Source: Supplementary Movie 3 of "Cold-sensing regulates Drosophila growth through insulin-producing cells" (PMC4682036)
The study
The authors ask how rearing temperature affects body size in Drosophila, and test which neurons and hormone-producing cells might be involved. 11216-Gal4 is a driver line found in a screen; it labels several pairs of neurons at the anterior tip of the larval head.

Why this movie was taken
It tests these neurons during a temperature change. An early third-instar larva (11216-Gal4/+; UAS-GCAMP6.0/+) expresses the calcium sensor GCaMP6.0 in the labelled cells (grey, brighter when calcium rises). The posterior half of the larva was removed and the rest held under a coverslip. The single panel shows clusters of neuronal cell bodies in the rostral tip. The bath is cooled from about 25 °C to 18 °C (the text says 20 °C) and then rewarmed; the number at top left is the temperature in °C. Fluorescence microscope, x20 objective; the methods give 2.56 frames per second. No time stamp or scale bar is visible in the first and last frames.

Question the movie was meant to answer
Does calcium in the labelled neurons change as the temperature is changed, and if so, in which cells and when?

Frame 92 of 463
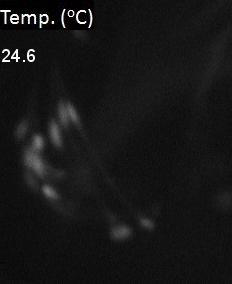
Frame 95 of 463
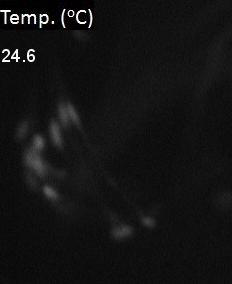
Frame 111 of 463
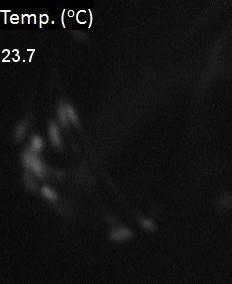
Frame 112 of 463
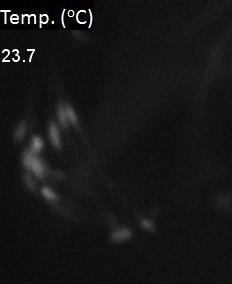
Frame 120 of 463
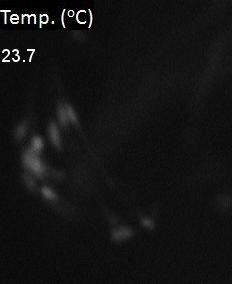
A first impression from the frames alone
Strong hysteresis: bright at 24.8 °C while cooling, dark from 21.1 °C up while rewarming. Seen: the elongated somata peak near 24.8 °C (frame 67), fade to a partial plateau at 20.5 °C, and are almost invisible at 21.1 °C on rewarming (383-397). Brightness therefore does not map onto absolute temperature. Inference: the cells mainly signal falling temperature, with a smaller maintained signal in the cold that slight warming abolishes. Gradual blurring of this group suggests that part of the fading may be loss of focus, but the synchronous switch-off is too fast for that drift.

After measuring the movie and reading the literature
Cool-sensing cells respond to cooling, then fade
In one fly larva, three of three nerve cells beside the main head cluster light up when cooling starts, fade while it is still getting colder and go dark early in rewarming; the source paper already plots these traces and later studies of larval cool-sensing cells report most of the behaviour.

One larva and one temperature cycle are all that can be tested, without a reference dye or a thermometer in the tissue. Within that limit the observation holds in three of three elongated cells. They brighten as cooling begins, lose 58-71% of the response while the bath grows colder, and are dark by the 21.1 °C label on rewarming. I measured them after following tissue that slides about 31 pixels and correcting exposure jumps.

Focus is not the main cause: the one soma I could fit keeps its width as its signal falls, and nearby cells stay bright through the switch-off. Timing is the stronger rival. Calcium moves before the displayed number at both turns, and 75-77% of the switch-off happens while the label still says 20.5 °C. Allowing a free shift, a simple temperature code explains 58-73% of the signal in these three cells, and cannot produce a fade during cooling. For the two spots on the opposite side, however, a shift explains 90-92%, so a true loop is not shown there. Those spots fade only 18-30% and keep about three quarters of their signal at 21.1 °C.

The fade is seen; adaptation is the likely cause but untested. Supplementary Fig. 11 supports it, with three plotted neurons fading at a held 24 °C. Rate coding, a true maintained cold signal and the exact warming needed remain untested. A dip near frame 300 is unexplained.

The source paper already plots this recording with its temperature in Fig. 3e, without comment on the fade or rewarming in the passages read. Its trace b drops before rewarming, unlike the tracked cell; a fixed measuring region reproduces that for b but wrongly predicts a similar drop for c, so the reason is unsettled.

The nearest paper, PMC8055001, reports that dorsal-organ cool cells hold their signal in constant cold and drop it rapidly on warming. The stronger fade here differs, but its source paper already shows it. What may be new is only the inequality of the two sides, which heat flow, focus or subtype could explain.

The loop could not be repeated in either of two other movies opened. In Movie 4, warming leaves three of six tracked cells undimmed while three dim, one of them from the start; focus was not tested. I score the finding low: real, reasonably read, already plotted.

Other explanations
1. Thermometer or label lag as the sole cause of the loop: about 0.12 for a-c. For: calcium moves before the label at both turns; shifting the label raises the fit strongly in every cell tested, and is enough (R2 0.90-0.92) for the 2 opposite-side spots. Against: a-c reach only 0.58-0.73, and fade during cooling. Lag probably enlarges the loop in a-c.

2. Focus or drift as main cause: about 0.07. For: strong drift; opposite cells look better resolved later, so their small fade may be underestimated. Against: soma a keeps its width (1 of 3 fitted); wide region falls in step; neighbouring cells stay bright through the switch-off.

3. Bleaching or lamp change: about 0.05 for the fade, near 0 for the switch-off. For: tissue background declines about 10-18%, and spot clu3 in the cluster also declines slowly. Against: clu2 and clu4 hold or rise during cooling.

4. GCaMP's own temperature dependence: about 0.03; cells in one field behave differently.

5. Calcium handling, indicator or channel desensitization: not separable from adaptation with these data.

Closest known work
Nearest: PMC8055001 (2021; opened). Ir21a-labelled dorsal-organ cool cells rise on cooling and fall on warming; in 60 s of constant cold the signal 'only subtly declined' but 'rapidly dropped to the pre-stimulus level upon warming' (S4 Fig, 7 cells from 3 animals; image not viewed). Same: maintained cold signal ended by warming. Differs: little fading there, 58-71% here in 3 of 3 cells but only 18-30% in the opposite 2. It describes the adult cooling-cell sensor made by the same receptors as phasic.

PMC4851551 (2016; opened): same cell type, up on cooling and down on warming in a sine wave. PMC10641456 (2023; opened): larger responses at steeper cooling. PMC11459462 (2024; opened): A-type and B-type cool cells have distinct calcium dynamics. PMC4299240 (Klein 2015): not available.

Left as new: at most the unequal fade and switch-off time of the two sides, in one larva.

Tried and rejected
Phase correlation failed on an unsupported option; replaced by windowed correlation. Focus as main cause rejected. Pure lag rejected for a-c, not rejected for the opposite group. Steps at frames 259 and 320 are largely exposure jumps. Explaining Fig. 3e by fixed regions: works for b, fails for c. Movie 4 as a clean negative control rejected: 3 of 6 cells dim, focus untested. Searches for the 2015 cool-cell paper, the opponent-thermosensor paper and the adult phasic-sensor paper found no readable copy.

